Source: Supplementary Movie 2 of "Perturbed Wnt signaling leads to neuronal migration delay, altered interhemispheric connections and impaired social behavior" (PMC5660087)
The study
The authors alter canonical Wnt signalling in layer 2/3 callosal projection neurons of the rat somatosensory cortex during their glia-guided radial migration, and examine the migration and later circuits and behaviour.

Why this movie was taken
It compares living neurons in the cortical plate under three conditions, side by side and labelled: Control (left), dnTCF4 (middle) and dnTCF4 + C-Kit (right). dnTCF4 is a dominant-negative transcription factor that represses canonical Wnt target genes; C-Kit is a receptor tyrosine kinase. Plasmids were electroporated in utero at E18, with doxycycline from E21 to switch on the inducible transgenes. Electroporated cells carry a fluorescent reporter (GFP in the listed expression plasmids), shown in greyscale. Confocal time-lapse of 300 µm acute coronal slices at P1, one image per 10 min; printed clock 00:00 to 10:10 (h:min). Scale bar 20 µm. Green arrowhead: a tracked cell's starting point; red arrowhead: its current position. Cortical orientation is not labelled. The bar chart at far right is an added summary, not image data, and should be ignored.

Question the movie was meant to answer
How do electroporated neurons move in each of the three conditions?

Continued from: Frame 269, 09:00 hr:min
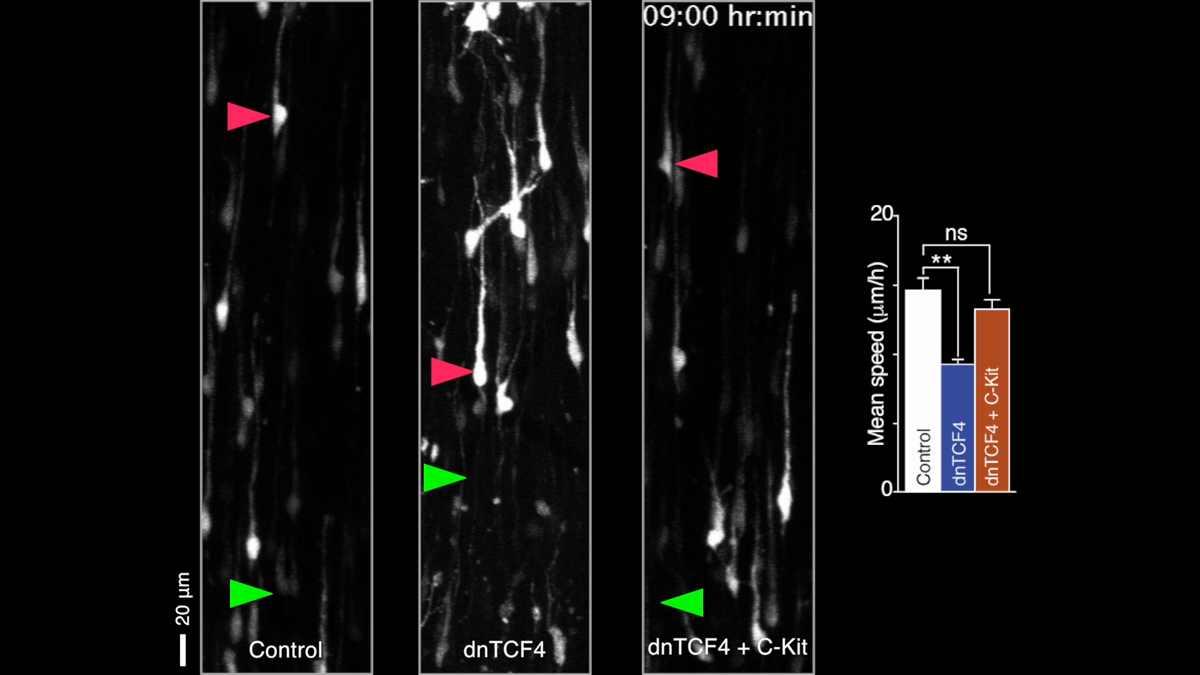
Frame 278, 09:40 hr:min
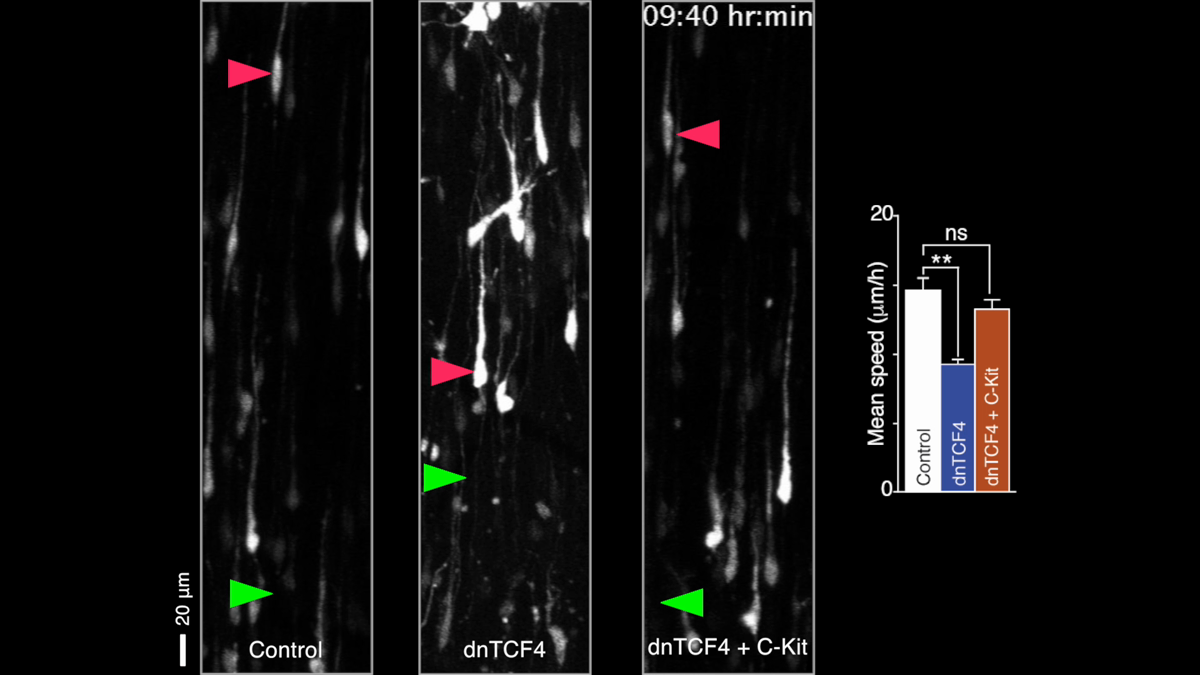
The control neurons pair quiet stretching with abrupt nuclear steps, while the tracked dnTCF4 neuron makes none. The tracked control soma hardly moves for 20 min, but its rounded wedge tapers forward into the process. It then jumps roughly 20 µm within ten minutes and settles as a slender spindle. Traction probably builds before the rear releases. A control neighbour holds equally long, creeps about 9 µm, then apparently covers some 30 µm in the last ten minutes, greatly elongated.

With C-Kit added, the tracked soma moves about 18 µm more evenly, stretching as it goes. The bead-leaving neuron elongates, then rounds up about 25 µm farther on, its third such cycle. The irregular neuron stays put.

The tracked dnTCF4 soma gains nothing, and its tip twigs look no longer than before, so the slight lengthening I reported was not sustained. The neighbour with the oblique process draws its rear in a further 5–6 µm until soma and process form one tilted rod, as if its body were being pulled across the radial axis. The wedge-shaped neuron also rests, yet the edge cell advances about 16 µm and a bright neighbour about 7 µm, so repressed neurons still locomote unevenly.

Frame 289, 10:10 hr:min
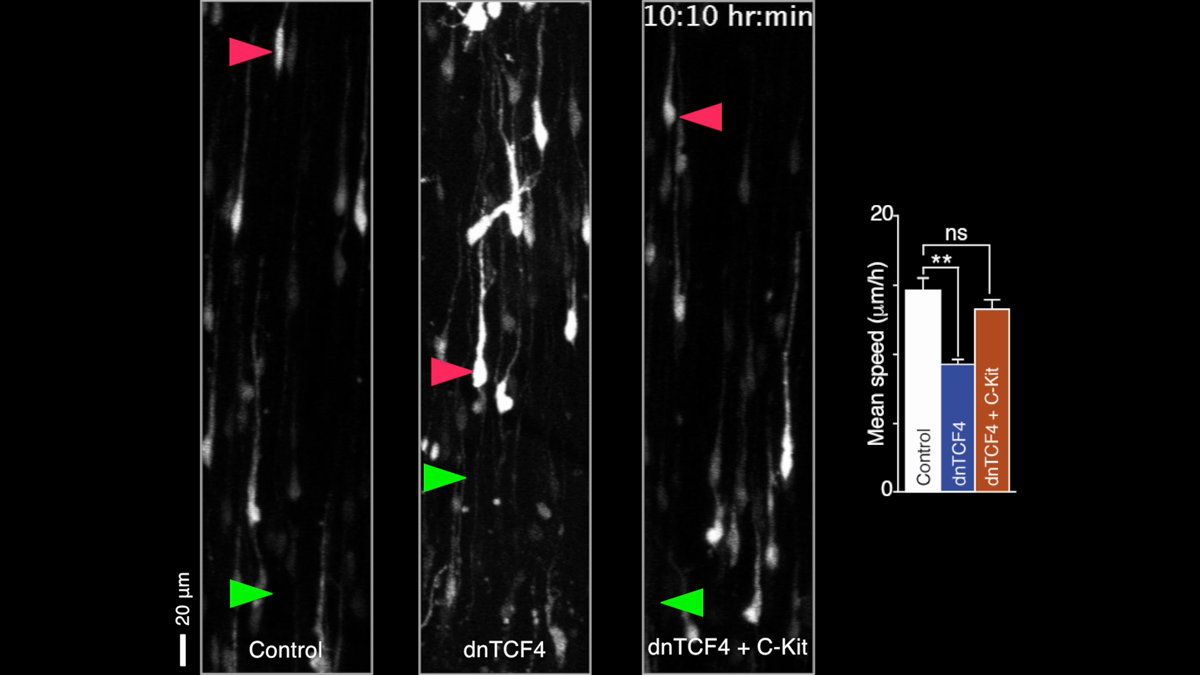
The interval closes with the same contrast: control and C-Kit neurons keep advancing, while the tracked dnTCF4 neuron holds its polarity without moving its nucleus. The control soma covers about 15 µm in uneven steps, and a neighbour compacts into a wedge about 15 µm farther on, as expected of rear retraction.

With C-Kit added, the tracked soma gains about 11 µm and shortens from spindle to teardrop. A bright bipolar neighbour moves about 16 µm, though others barely move.

The tracked dnTCF4 soma stays put as its fine side twigs rearrange. The neighbour's oblique process stays thick while the twigs beyond its crossing with the next cell lose reach, and another repressed neuron draws its rear in about 7 µm.

Over ten hours, the tracked somata covered about 340 µm (control), 310 µm (C-Kit) and 65 µm (dnTCF4). In these examples, repression probably lengthens pauses and weakens coupling of protrusion to nuclear steps, while C-Kit is associated with near-control progress. Other repressed neurons moved faster than the tracked one, and single tracks cannot prove rescue.

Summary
Layer 2/3 callosal neurons migrate through the cortical plate by extending a leading process and then drawing the soma into it. In other work, a locomoting neuron forms a dilation ahead of the soma, its nucleus elongates into it, and the cycle repeats (PMC5532600). Radial glia, nuclei and motors were not labelled here.

From 00:00, most neurons in all conditions were bipolar and aligned. The tracked control soma repeatedly stretched, jumped and compacted, including steps at 04:20–04:30 and 09:20–09:30, covering roughly 340 µm in ten hours. The tracked dnTCF4 neuron took one full step near 02:50 and a slower advance of about 20 µm between 04:30 and 05:20. It was essentially stationary from about 05:50, after about 65 µm, although its leading process kept changing at the tip. Other repressed neurons still stepped, so translocation was not abolished. The tracked dnTCF4 + C-Kit neuron nearly stalled until 02:40, then advanced with shorter pauses, including a large step at 04:30–04:40, to roughly 310 µm. Repressing Wnt target genes thus probably lengthens rests between nuclear steps more than it removes polarity, although one repressed neighbour also turned off the radial axis.

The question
Control neurons move by sustained, saltatory locomotion; dnTCF4 neurons more often pause, with protrusion outpacing soma movement; many dnTCF4 + C-Kit neurons progress much like controls. The tracked somata averaged about 34, 6 and 30 µm/h, respectively. The frames at 02:50, 04:50, 07:30 and 10:10 show the separation: the dnTCF4 soma is at the same place in the last two, while the others have moved on.

The tracked cells exaggerate the contrast. Five bright dnTCF4 neighbours averaged about 4 to 22 µm/h, so the tracked one is near the slow end. Many control and C-Kit neighbours moved at about 13–40 µm/h, but one control neuron managed only about 4 µm/h over eight hours, and one C-Kit neuron hardly moved. The movie therefore answers partly: it shows how these cells move, but one field per condition cannot establish typical speeds or rescue. C-Kit expression, Wnt transcription, the glia and the motors are not visible.

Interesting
First, the tracked dnTCF4 neuron still stepped for five hours, then stopped while its front stayed active. Repression may accumulate, or the cell may be settling prematurely. I am confident of the arrest, not of its cause, because a control neuron also rested for hours. Imaging the centrosome and nucleus, then withdrawing doxycycline, would show which step fails and whether it recovers.

Second, a bright dnTCF4 neighbour, bipolar at 02:50, grows an oblique process from about 07:50. It is stout by 08:30, and the soma then tilts into it. In the paper's Supplementary Movie 4, two other dnTCF4 neurons also send stout processes away from their original axis, so this may be the same loss of orientation, or early dendrite-like growth. Confidence in the process is high; its far end overlaps other cells. Sparse two-colour labelling with labelled glia and dendritic markers could test this.

Third, one irregular dnTCF4 + C-Kit neuron became streamlined by 07:30 yet advanced little in ten hours. Shape recovery and locomotion may be separable, or this cell may have little C-Kit. The stalling is clear; the explanation is a guess. Tagged C-Kit with tracking, plus kinase-dead C-Kit, would test dose and signalling.

